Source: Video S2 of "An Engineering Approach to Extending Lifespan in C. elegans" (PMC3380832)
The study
The authors make transgenic C. elegans carrying extra copies of worm genes, or zebrafish genes, chosen from pathways linked to ageing, singly or in combination. They measure lifespan and test cell physiology, stress resistance and general health against control worms.

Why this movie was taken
It is one of three movies of worms of different ages and strains, used to judge health by how the animals move. This one is labelled "Control 18 days old". In the paper, control means transgenic worms carrying only unc-119(+) and the sod-3::mCherry reporter; ages are counted in days of adulthood. The video caption does not restate the genotype. Single panel, greyscale image, 640 x 480 pixels, one dark worm on a paler background; no fluorescence is shown, so the mCherry reporter is not visible. The red text is only a label. 901 frames, about 443 distinct; frame interval, real duration and scale are not given.

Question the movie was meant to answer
How does a control worm of this age move, if at all, and what is its posture and body shape over time?

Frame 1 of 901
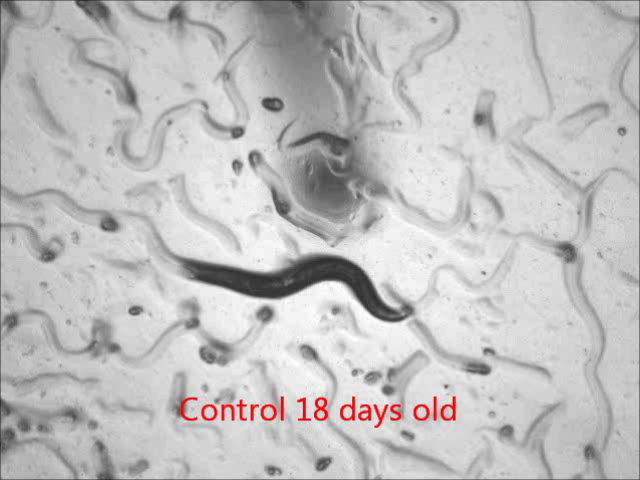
The subject is an old adult *C. elegans* (its sex cannot be read here), whose crawling tests nerve and muscle together. The worm normally moves when ventral cord motor neurons excite dorsal muscle while inhibiting the ventral muscle opposite, and vice versa. The resulting bends travel along the body, and the pressurised body cavity and elastic cuticle turn them into thrust against the agar. In other studies of ageing worms, body wall muscle filaments lose their parallel order (PMC8649172), yet in swimming worms coordination outlasts speed (PMC2877737). Old worms typically pass from free crawling to a stage of staying in one place while the head and body still change posture (PMC9524676). The movie asks how much of this system still works in a control at day 18.

At this instant the worm holds a shallow S, with opposite bends in the middle and near one hooked end, so its body is neither rod-straight nor limp. Its outline is smooth and full, which suggests that internal pressure and cuticle are intact. The dense trunk is probably mostly intestine and its stored material, seen in transmitted light. The paler tip at the hooked end could be the head with its clearer pharynx, but I cannot yet assign it. Sinuous tracks record earlier crawling on this plate, possibly by other worms. One posture cannot separate a pause from paralysis or death; only later bending can.

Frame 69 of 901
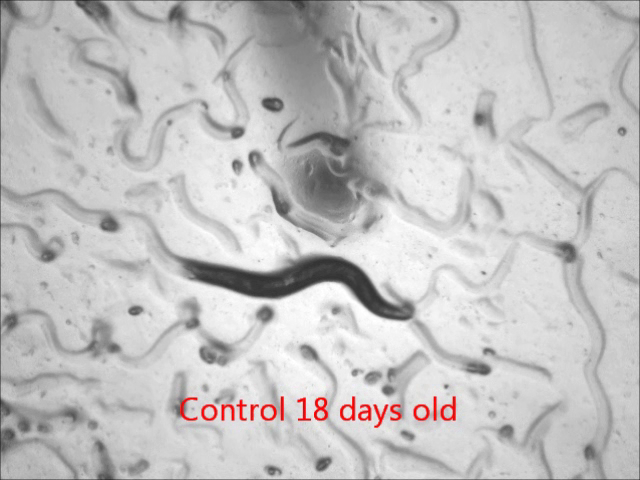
The worm is alive: it slowly unbends one end while the rest of its body stays in place. The tip keeps its curl for more than half the interval, then opens until the end lies level, still angled by roughly 30 degrees to the segment behind it. The two larger bends and the pale marks inside the trunk stay where they were, so no wave is carrying the trunk forward and the worm gains no ground.

This local relaxation probably reflects a shift in activity between opposing muscles at that end. If it is the head, as its blunt shape and mobility suggest, nerve ring motor neurons would drive its muscles separately from the ventral cord circuit that bends the trunk. In other studies, old worms stay in one place while still making repeated head and body posture changes after free crawling fades (PMC9524676), which would fit, but a tail twitch is not excluded. The still trunk could be resting or failing; without a prodding test, a pause cannot be told from lost capacity.

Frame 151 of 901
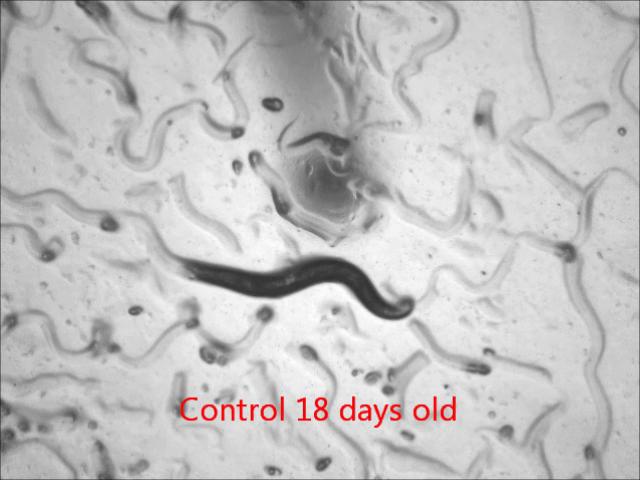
The worm still drives repeated bending at its mobile end, so the earlier unbending was one phase of a back-and-forth movement. The tip curls slightly, opens again until it is about level, then curls back into a rounded hook by the end of this interval. The hook looks tighter than it is, because the tip now lies against a small dark bump on its inner side, probably agar or film. Re-curling to the same side probably needs renewed contraction of the muscle on the inside of the hook; the opening could be contraction of the opposing muscle or simply elastic recoil of the cuticle.

The repetition makes head swinging more likely than a single tail twitch, though the pharynx is not resolved well enough to settle it. At its most open the end still angles toward the inner side relative to the segment behind, so the swing looks one-sided so far. The trunk's two bends and internal marks stay fixed: local motor output works, but it does not start a wave along the body. That could be weakened coupling to the trunk circuit, failing trunk muscle, or simply a resting state without a command to crawl.

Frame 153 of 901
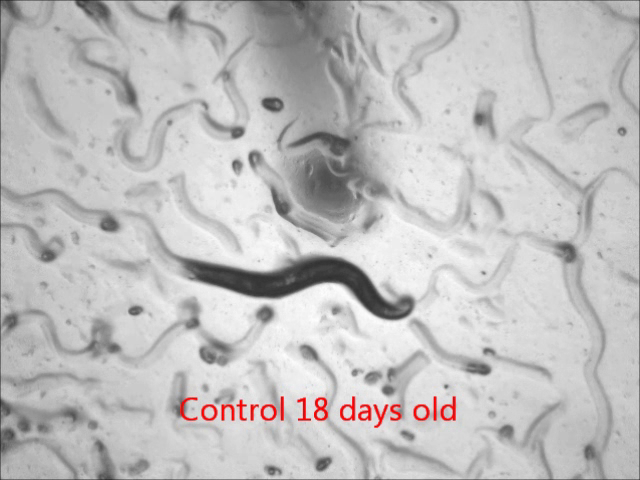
The worm does not visibly change posture over these two frames: the mobile end keeps its rounded hook and both trunk bends stay in place. The interval is far too short, compared with the slow swings seen so far, to show whether muscle on the inside of the hook is actively holding the curl or about to let go. It therefore adds no evidence of trunk paralysis.

The still pose does help a little with which end is which. The end opposite the hook tapers and lies on a groove in the agar that continues away from it, as if the worm had crawled in along that path with the hooked end leading. That would make the hooked end the head, but a fainter groove also starts near the hook, and worms can reverse, so the assignment remains probable.

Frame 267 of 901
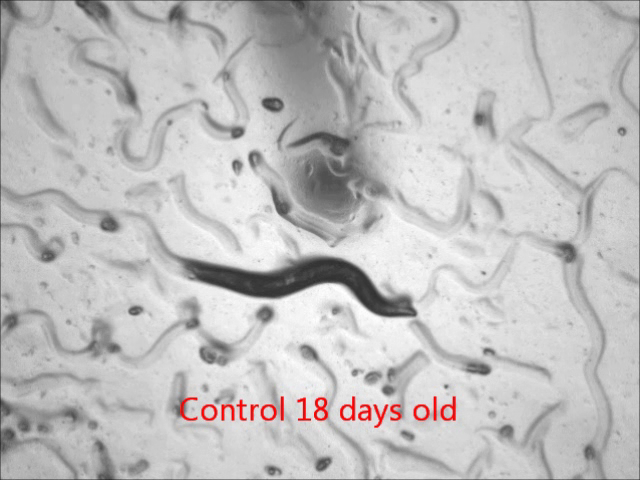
The worm keeps swinging its probable head through the same arc, so the circuit driving this end is still repeatedly active. The hook opens, curls again, then opens once more, with the two hooked extremes about 60 frames apart; real timing is unknown. The cycle therefore repeats, which argues against an isolated twitch and for alternating activation and release of the muscle on the inner side of the hook. The opened end comes level but still does not bend to the opposite side. The opposing muscle could be weak or poorly driven, or this could simply be a biased head posture.

A pale streak inside the opened tip could be clearer pharyngeal tissue, modestly favouring the head, but it is not resolved as a pharynx. The two trunk bends, the marks inside the trunk and the tapered end stay put through every swing, so head bending and trunk propulsion are uncoupled here. Repeated failure to start a wave makes a momentary gap between strokes less likely, but rest and lost trunk function remain indistinguishable.

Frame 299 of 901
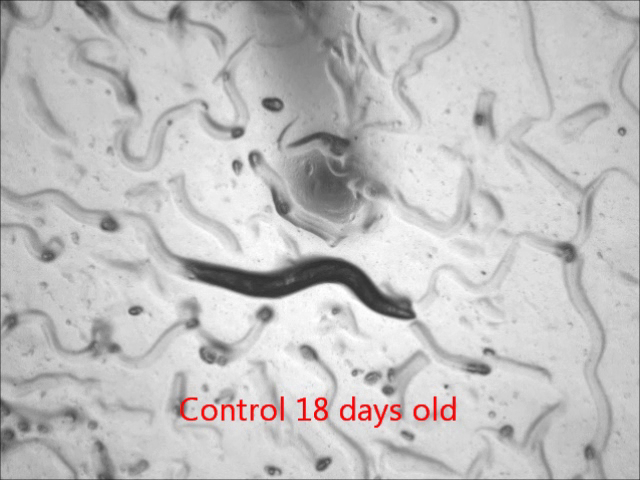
The worm completes another opening stroke at its probable head, carrying it past the level position of the previous note, and then begins to curl it back. The end reaches its most open pose about two thirds of the way through the interval, still some 20 degrees short of lining up with the segment behind it, and returns part of the way by the end. Muscle on the inside of the hook has probably relaxed, with elastic recoil or contraction of the opposing muscle doing the opening. The prompt return without a lasting stop suggests that inner-side muscle is already shortening again, rather than the head simply coming to rest. There is still no clear bend to the other side.

The pale streak in the tip turns with the head and stays along its axis, while the pale centre of the bump beside it stays put. The streak is therefore probably internal tissue and not only refraction at the agar, which modestly favours a pharynx although none is resolved. Both trunk bends, the trunk's internal marks and the tapered end again stay fixed, so this larger stroke does not recruit the trunk either.

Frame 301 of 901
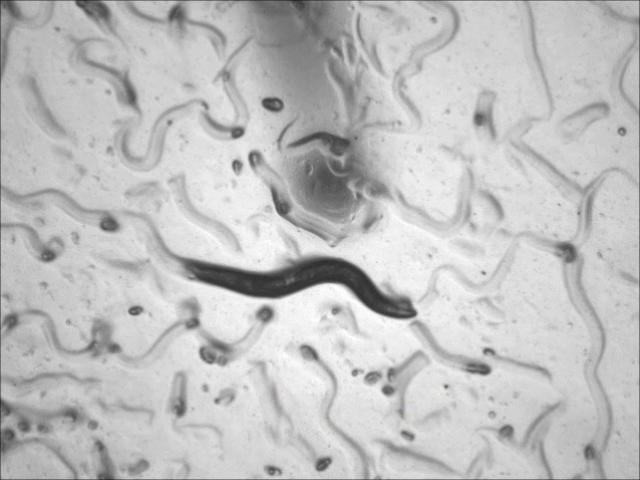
The worm curls its probable head very slightly back toward the hooked side, continuing the return that began just before, while its trunk bends and tapered end do not move. The tip shifts by only a small fraction of its own width, and these two frames probably hold only one new image, so the step is meaningful only as part of the slow return already under way.

Muscle inside the hook is therefore probably shortening again, although a head settling after its opening stroke cannot be excluded from so small a step. The outline stays smooth and full, with no sign of lost internal pressure. The next useful evidence would be whether the head goes on curling to the same side, crosses to the other, or finally recruits the trunk.

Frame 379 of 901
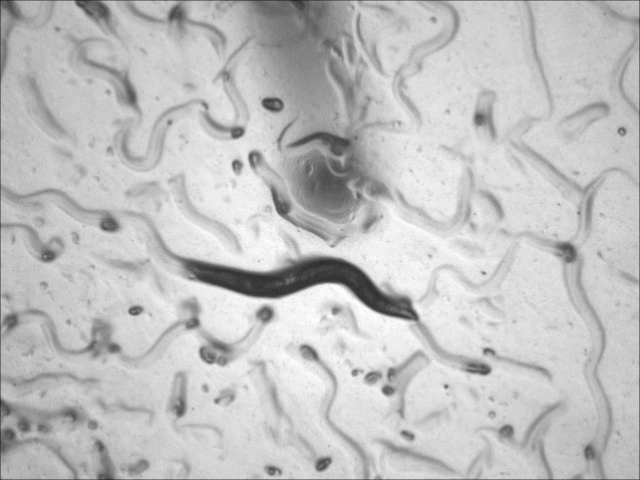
The worm makes another slow swing with its probable head. It first curls further back toward the hooked side, then reverses and opens steadily past its starting pose, ending about as straight as it has been so far. The re-curl shows that the inner muscle can still shorten. The slow, extended opening fits gradual release of that muscle with cuticle recoil, although weak contraction of the opposing muscle could add to it. Even now the end stays angled toward the inner side relative to the segment behind and does not clearly bend the other way.

The opened tip looks narrower and more pointed, which weakens bluntness as evidence for a head; the small bump left beside it stays put and is probably agar or film. The trunk bends and far end again remain fixed, so local motor output persists without a propulsive wave.

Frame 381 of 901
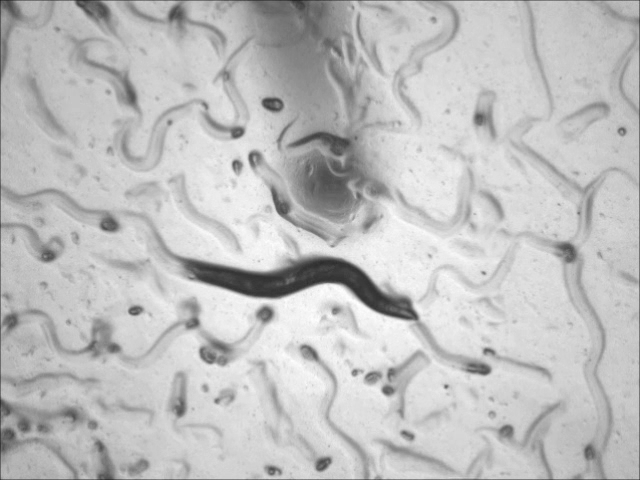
The worm holds its straightest head pose so far without visible movement, and both trunk bends and the far end also stay in place. Two frames are too few, against the slow swings seen earlier, to tell a pause at the end of the stroke from a longer stop. They also cannot show whether the muscles at this end are quiet or holding the pose with balanced tension.

With the end opened, its tip now points into a distinct groove that continues away from the worm. I gave the groove at the opposite end too much weight at frame 153: tracks run off both ends, so they do not show which way the worm arrived. Together with the narrow, pointed look of the mobile tip, this makes a moving tail a more serious alternative, and "head" should be read as provisional. Local motor output without trunk propulsion remains the firm conclusion either way.

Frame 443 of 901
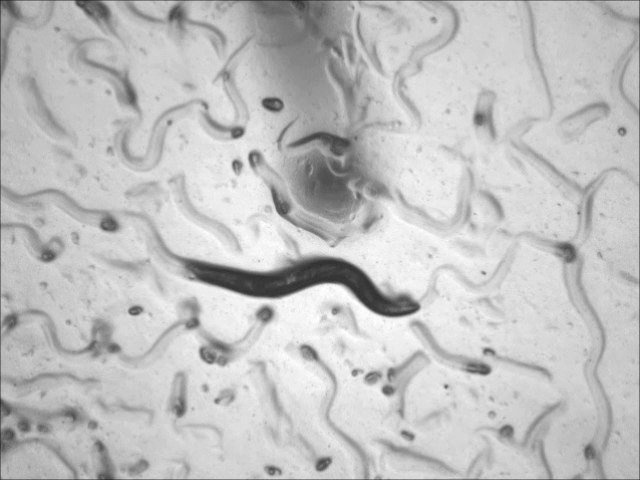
The worm curls its mobile end again from the straightest pose seen, so that pose was only a pause and muscle on the inner side of the hook can still shorten. The end bends progressively to a rounded hook about midway through the interval, then opens again, but stops at roughly level, short of its starting pose. Stroke size therefore varies, and opening can stall early, probably because some inner-side tension remains; passive recoil alone need not end at the same place each time. It still does not bend clearly to the opposite side.

The tip looks blunt when curled and pointed when opened, so its outline depends on posture. I gave that pointed look too much weight at frame 381: it supports tail no better than bluntness supports head. The pale interior returns with the curl, but still shows no recognisable pharynx.

Both trunk bends and the far end stay fixed through the whole stroke. Local bending thus persists without recruiting a propulsive wave, though a resting trunk is still not excluded.

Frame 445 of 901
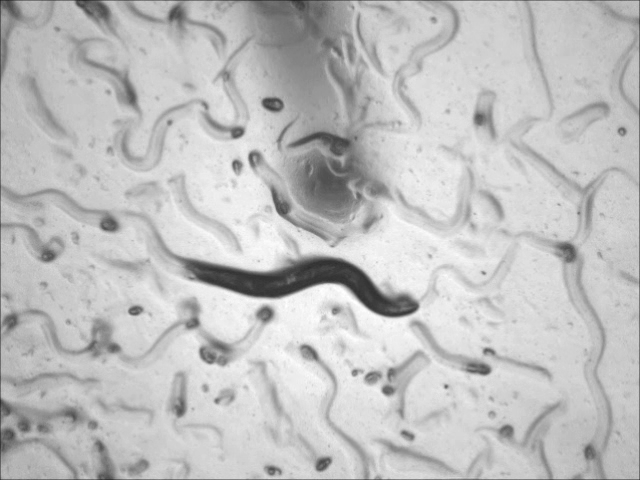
The worm stays in its partly opened pose, with at most a very slight pull of the mobile tip back toward the hooked side. The tip looks marginally shorter and blunter while the marks in the agar around it hold still, but the shift is too small to count as a new stroke.

If it continues as a curl, muscle on the inner side of the hook would be contracting again before the end had fully straightened. The incomplete opening I described at frame 443 would then be better explained by an early reversal of drive than by leftover tension or stalled recoil. If the tip simply stays here, a pause with some remaining inner-side tension fits equally well.

Both trunk bends and the far end are unchanged. So short an interval adds nothing on whether the trunk is resting or has lost function, or on which end is the head.

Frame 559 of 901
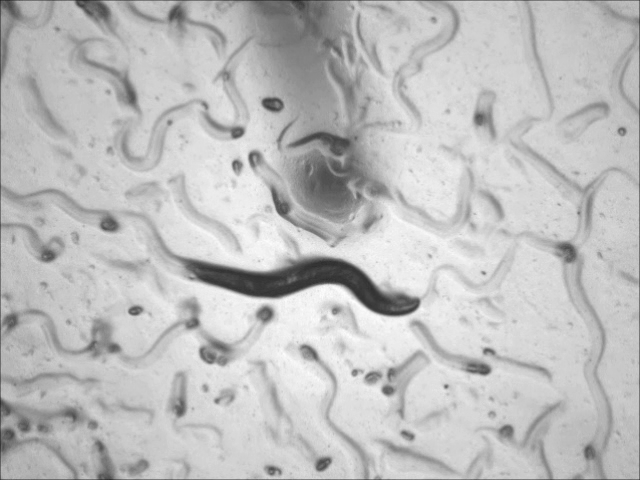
The worm completes another full bending cycle at its mobile end and begins the next: the end curls into a tight hook, opens through level to an extreme with the tip angled away from the hooked side, then starts curling back. The slight pull at frame 445 therefore led into a real stroke, making early reversal of muscle drive the better explanation for the incomplete opening at frame 443.

At full opening, the very tip bends slightly outward relative to the segment just behind it, which keeps some inward curve. Simple recoil toward straight would not readily produce this small counter-bend, so the opposing muscle probably contracts, at least near the tip. My one-sided description now needs softening, although the whole end still does not swing into an opposite hook. Separate bending of the tip modestly favours a head, whose muscles can be controlled locally, but no pharynx is resolved.

Both trunk bends and the far end remain fixed, so even this larger cycle produces no propulsive wave.

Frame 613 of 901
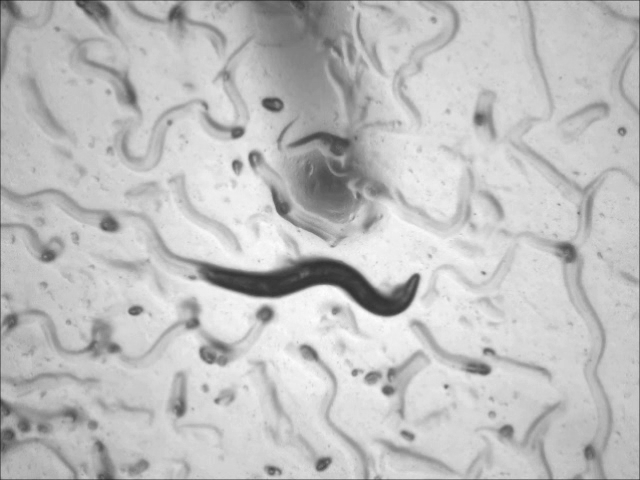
The worm now moves its whole body a short way, with the mobile end leading. That end curls from level into an upright hook and late on tilts slightly outward. Meanwhile the far tapered end draws in along its groove, and pale marks inside the trunk shift toward the hook. The two bends stay in nearly the same places on the agar, so the body slides through them, by about a twentieth of its length. Shortening at the far end alone would not move mid-trunk marks as far as the far end itself, which is what they do here.

Sliding through fixed bends means different trunk segments bend in turn, so trunk muscle is probably active, slowly and weakly. Fixed bends alone could not show this, since in normal crawling bends also stay nearly fixed on the agar; the internal marks do, and in all earlier intervals they had stayed put. The slide begins as the end starts a new inward curl and runs on steadily through the outward tilt.

Leading the advance favours the mobile end being the head, but a short reversal remains possible. Complete loss of trunk propulsion is now unlikely.

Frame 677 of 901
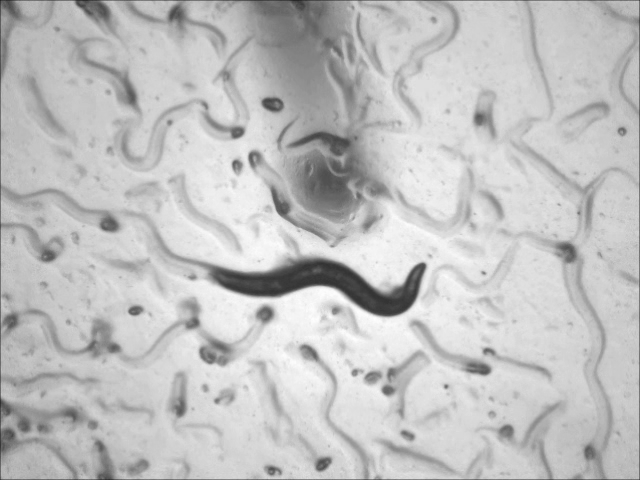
The worm keeps crawling slowly with its mobile end leading, so the earlier advance was not a single tug. Pale internal marks and the tapered far end shift forward together by roughly a twentieth of a body length. A longer stretch of body now extends beyond the front bend, while both bends barely move on the agar. Trunk segments must therefore be changing curvature in sequence, probably through weak, alternating muscle drive.

The leading end first pulls inward to an upright hook, then tilts outward with a small counter-bend at its tip. That repeats the counter-bend seen earlier, supporting contraction of the opposing muscle, and it may start the next body bend, though none has yet travelled along the trunk. Exploratory tip bending during a sustained advance makes this end more likely the head, with a slow reversal not fully excluded. Such slow progress could reflect weak muscle, weak motor drive or low arousal; movement alone cannot separate these.

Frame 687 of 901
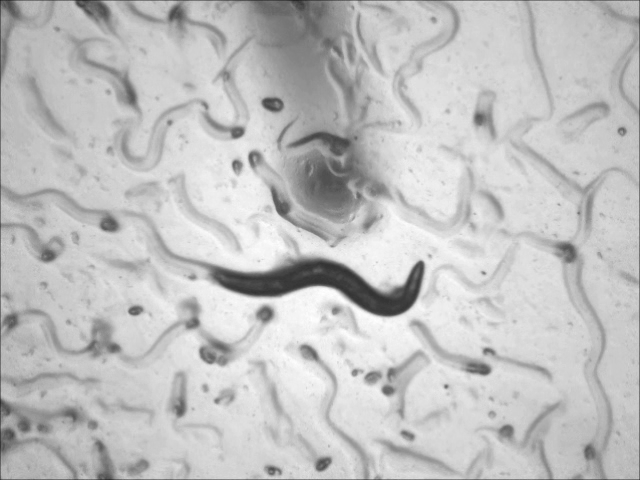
The worm withdraws the small outward counter-bend at its leading tip, so this end now rises nearly straight from the front bend. The tip swings back toward the inner side by less than its own width, gathering pace through the interval. Opposing muscle near the tip has probably let go, with recoil of the cuticle or renewed contraction of inner-side muscle bringing it back. Recoil alone should slow as the end straightens, so the rising pace modestly favours contraction.

The front bend behind the tip keeps its shape, and no outward curve passes backward into it. At frame 677 I suggested that the counter-bend might start the next body bend; its withdrawal makes a local, exploratory tip movement more likely, at least for this stroke.

The trunk's pale marks and the tapered far end advance by well under one percent of body length, barely enough to detect. That is what a slower continuing crawl would give over so short an interval.

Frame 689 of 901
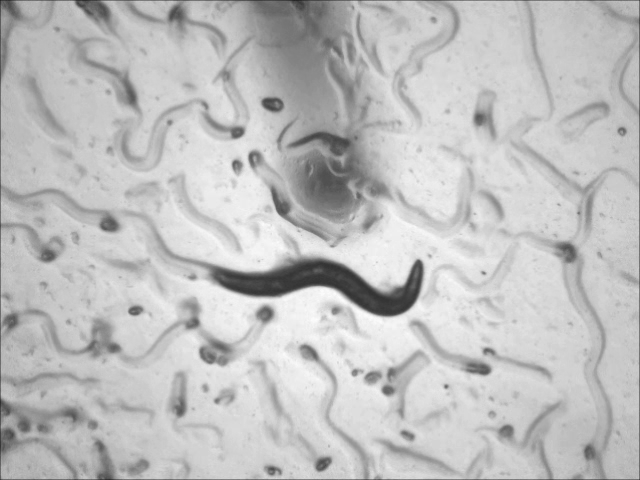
The worm edges its leading tip a little further toward the inner side, continuing the withdrawal of the previous interval. The tip moves by roughly a quarter of its own width, while the nearby mark in the agar stays put, so this is a real but very small movement. The outer side of the tip now looks slightly rounded rather than straight. That modestly favours renewed contraction of inner-side muscle over cuticle recoil alone, because recoil should slow down as the end straightens. The next frames would support this if the end goes on into another hook.

The front bend, the trunk's pale marks and the tapered far end do not visibly move, so only the tip is visibly active here. Two frames are too few, at this worm's pace, to tell whether the crawl has paused.

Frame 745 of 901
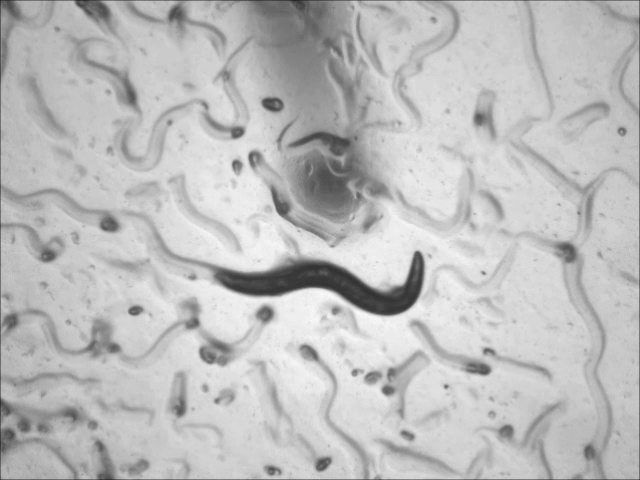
The worm finishes its slow advance while the leading end sweeps through one small cycle. The tip first rounds slightly inward, which modestly supports the inner-side contraction suggested at frame 689, though it never forms a full hook. It then tilts outward with the familiar counter-bend and returns to nearly upright by the end. Opposing muscles near the tip are therefore probably taking turns, with cuticle recoil possibly helping the return.

Pale marks inside the trunk slide forward by another two to three percent of body length, at about half the pace of the first part of the crawl, and stop roughly three quarters of the way through this interval. The leading end extends by a little more than that beyond the front bend, which keeps its place on the agar, so whole-body sliding explains most of its reach and straightening the rest. The crawl thus slowed and ended; it did not pause and start again. The outward counter-bend is again withdrawn without passing backward, so it looks more like local searching than a new body bend.

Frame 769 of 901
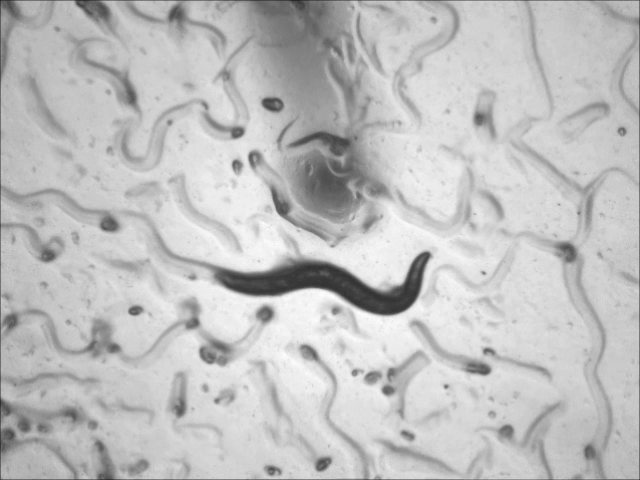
The worm begins another outward stroke at its leading end, so the nearly upright pose at frame 745 was a turning point in the cycle, not a rest. The tip moves away from the inner side by roughly its own width at a fairly even pace, without the stall seen in some earlier openings. The segment just behind it leans the same way, and the outer side near the tip becomes slightly hollow, restoring the small counter-bend. Recoil toward straight would not readily produce that reversed curve, so opposing muscle near the tip is probably contracting while inner-side muscle lets go.

The return of this bend after each withdrawal shows that the local circuit can still alternate sides, though slowly and over a small range. The pale trunk marks and the tapered far end show no clear advance, so the crawl is paused or too slow to detect here. Whether the counter-bend passes backward or is withdrawn again will show if this stroke is propulsive or only searching.

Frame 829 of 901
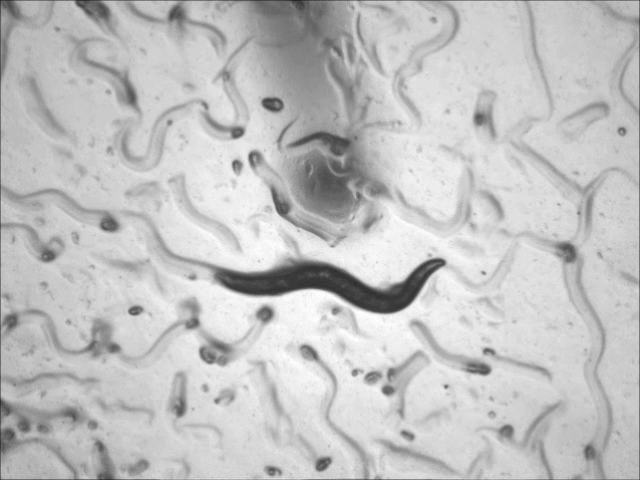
The worm turns its new outward stroke into a broader swing, with small tip movements riding on it. The tip first curves outward, straightens in line with the segment behind it, then begins to bend outward again, so far somewhat less sharply than the first time. Throughout, that segment keeps leaning further from the inner side, and the front bend becomes wider and shallower.

The renewed outward curve makes active contraction of the opposing muscle near the tip more secure. The wider front bend could come from inner-side muscle releasing there, helped by cuticle recoil. In other studies, small head casts are nested in slower propagated head bends, with partly different motor neurons driving each (PMC7014571); this two-level pattern therefore further favours the head.

The outward swing thus reaches beyond the tip, unlike the searching movements noted earlier, but no outward bend has passed into the trunk. With the pale trunk marks and far end showing no clear advance, it could be preparing a new crawling bend or just be a larger search.

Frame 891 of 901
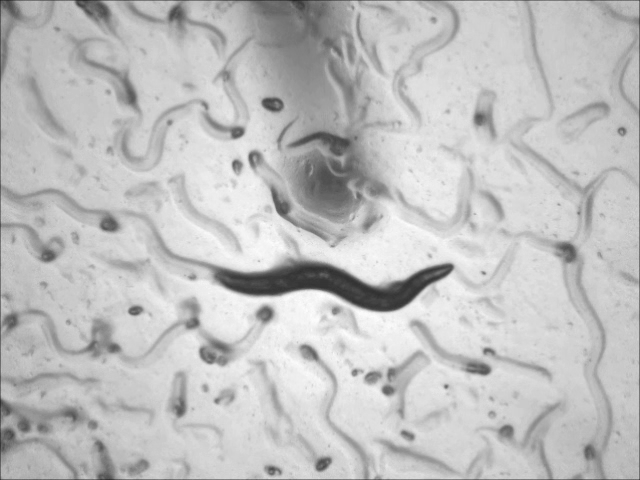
The worm carries its outward stroke into the clearest opposite-side bend so far, then straightens only the tip. Over the first half of the interval the tip curls away from the inner side into a short, rounded hook. It then opens gradually until the whole end lies almost straight, while the segment behind keeps its new outward lean and the front bend becomes shallower. Opposing muscle near the tip can therefore bend it well past straight, so the one-sided bias I described early on was not a fixed limit. The straightening probably reflects that muscle relaxing, with recoil or inner-side contraction helping.

Tip and adjoining segment thus move partly independently, which again favours a head. The outward curve flattens where it formed and does not pass into the trunk, whose pale marks and far end show no clear advance. This stroke therefore looks more like searching or reorientation than propulsion, though the maintained lean could precede a slow turn.

